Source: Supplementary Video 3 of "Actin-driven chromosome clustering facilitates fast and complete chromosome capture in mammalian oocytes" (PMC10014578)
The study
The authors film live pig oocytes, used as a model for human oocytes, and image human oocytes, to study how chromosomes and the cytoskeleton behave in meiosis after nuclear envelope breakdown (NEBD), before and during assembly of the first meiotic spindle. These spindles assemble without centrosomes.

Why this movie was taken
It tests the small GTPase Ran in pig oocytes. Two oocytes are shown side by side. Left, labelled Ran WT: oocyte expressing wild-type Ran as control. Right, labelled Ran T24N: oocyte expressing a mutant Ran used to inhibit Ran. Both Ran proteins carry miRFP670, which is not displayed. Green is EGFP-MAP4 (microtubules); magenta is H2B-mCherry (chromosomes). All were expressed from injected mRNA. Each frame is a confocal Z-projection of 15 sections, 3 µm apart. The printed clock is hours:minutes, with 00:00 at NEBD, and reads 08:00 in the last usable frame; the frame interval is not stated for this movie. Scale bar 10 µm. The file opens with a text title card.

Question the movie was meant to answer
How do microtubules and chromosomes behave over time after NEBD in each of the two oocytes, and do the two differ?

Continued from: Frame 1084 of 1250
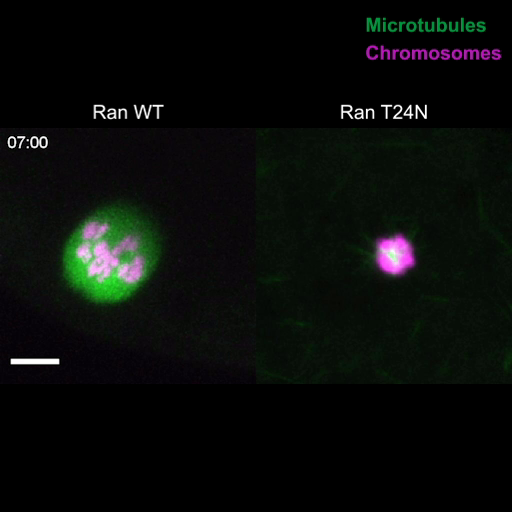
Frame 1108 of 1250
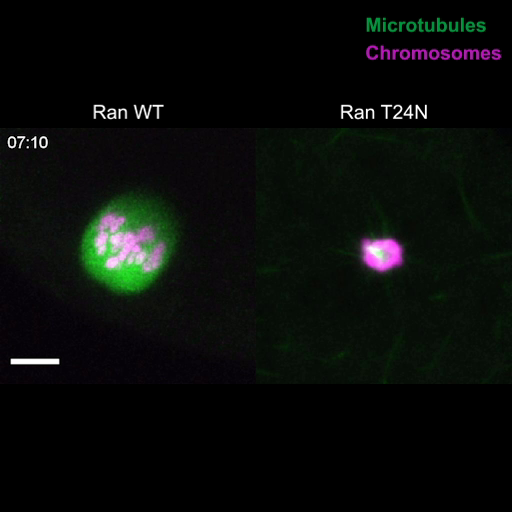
The Ran T24N oocyte again draws its microtubules to one side of the chromosome cluster. EGFP-MAP4 extends from the core into a bright streak that reaches the edge through a gap in the chromosome ring, and faint fibres up to about 7–8 µm long fan out, mostly from that side. Because a lopsided array recurs twenty minutes after 06:50, I dismissed it too quickly: a weak monopole-like array that turns in and out of view fits as well as one that repeatedly collapses. Neither makes a bipolar spindle, and the chromosomes stay in a cluster about 8 by 7 µm.

In Ran WT, the gaps beside the end groups narrow and separate bivalents become clearer. Round or compact masses at both ends give way to rods lying roughly crosswise to the band, as expected if kinetochores are regaining tension, though rotation could turn them too. The array shifts about 4–5 µm, probably with the cytoplasm or oocyte, and stays about 20 µm across without focused poles.

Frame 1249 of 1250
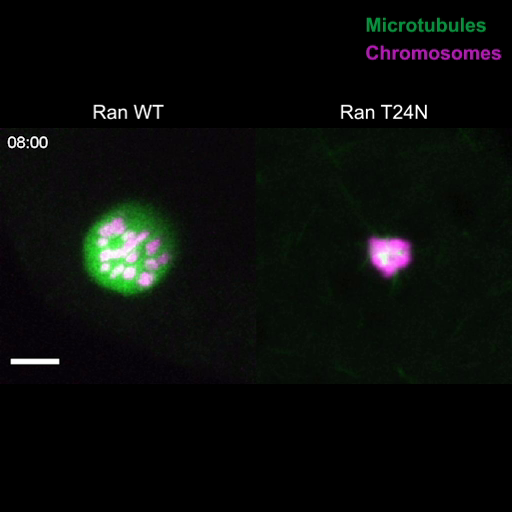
The Ran WT oocyte loosens its band of bivalents into a broader field inside a rounded array about 18–20 µm across. Between 07:30 and 08:00 wider gaps open and several elongated bivalents become round dots, although a central row and one compact group remain; the band widens only slightly, to about 12 µm. The array also shortens by 1–2 µm along its former long axis. Alignment could be relaxing, or the spindle could be tilting so that some bivalents are seen nearer end-on. EGFP-MAP4 streaks crosswise to the band remain strong at 08:00, so the axis still lies partly in view and any tilt is probably partial. Focused poles are still not visible.

The Ran T24N oocyte keeps its lopsided core and short fibres until 07:30. Both labels and the surrounding cytoplasm dim at 07:40 and most at 07:50, so the weaker, more even core then is probably an imaging or depth effect rather than polymer loss. By 08:00 the bright core is back, with a smaller spot beside it and a few short fibres. The chromosomes remain clustered, about 9 µm across. In this pair, early gathering survives Ran inhibition, whereas the dense microtubule array and bivalent dispersal do not.

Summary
After NEBD, a pig oocyte gathers its scattered bivalents, then builds a centrosome-free microtubule array around them. Ran-GTP made at chromatin is thought, from other systems, to promote that assembly. Between 00:00 and about 00:50, both oocytes drew their chromosomes together with no visible fibres linking them, probably mainly through an actin network that is not labelled here. The Ran WT clump compacted to about 11 µm at 01:20 while EGFP-MAP4 built up around it. From 01:30 polymer filled the gaps and the clump reopened, spreading its bivalents to about 20 µm by 02:20 and resolving most of them by 03:00. From 03:10 to 03:30 they aligned into a broad band about 22 µm long, which kept rearranging and shortened to about 15 µm by 06:00. The array became slightly longer across this band, as expected along a spindle axis, but showed no focused poles. The Ran T24N oocyte kept its chromosomes in one cluster of about 8–10 µm. A haze as weak as Ran WT's appeared at 00:50 and faded. Sparse fibres returned from about 03:00, formed opposed flank bundles at 03:40–04:30, and a small core from 06:00, but the bivalents never dispersed.

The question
The movie answers this clearly for these two oocytes, but only partly as a test of Ran in general. Both gather their chromosomes (frames 76–196), so early gathering persists with Ran inhibited. They diverge by frame 361. Ran WT builds a dense array that separates bivalents (frames 412–508) and aligns them, though unstably (from frame 556). Ran T24N forms only sparse fibres, short-lived bundles and a late core, without dispersal (frames 652–1249). This supports Ran-GTP driving bulk assembly, but not all microtubule formation; in mouse oocytes, by contrast, the Ran-GTP gradient is reported to be dispensable for the first meiotic spindle (PMC2556383). One oocyte per condition, different starting layouts and unseen Ran levels limit generality. Ran WT shows a bipolar-like axis, with crosswise bivalents and EGFP-MAP4 streaks, but no focused poles.

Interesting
1. Detached chromosome groups converge in Ran T24N at roughly 0.4 µm per minute without visible microtubules. Other pig oocytes in this study show actin cables around gathering chromosomes, so actin is likely; another, with actin and microtubules both inhibited, still clusters with its lamina, but over hours. I am confident of the movement, but not its cause here. Imaging actin in Ran T24N, and comparing latrunculin with nocodazole, would test this.

2. Ran T24N microtubules form opposed bundles on the cluster's flanks for nearly an hour, lose them, and later form a core. Capture of cytoplasmic microtubules or a Ran-independent pathway may supply them. Cytoplasmic microtubules look clearer than in Ran WT, but fixed pig oocytes in this study have a rich cytoplasmic meshwork, so expression or display contrast may explain that. I am moderately sure of the pattern. Tracking EB3 comets and inhibiting Aurora B/C would separate these sources.

3. Ran WT bivalents align before focused poles are visible, then rearrange for hours. Attachments may form on a broad, barrel-like array before they are stable; my confidence is low, because tilt and depth alter the view. Three-dimensional reconstruction with kinetochore and pole markers would show which is right.

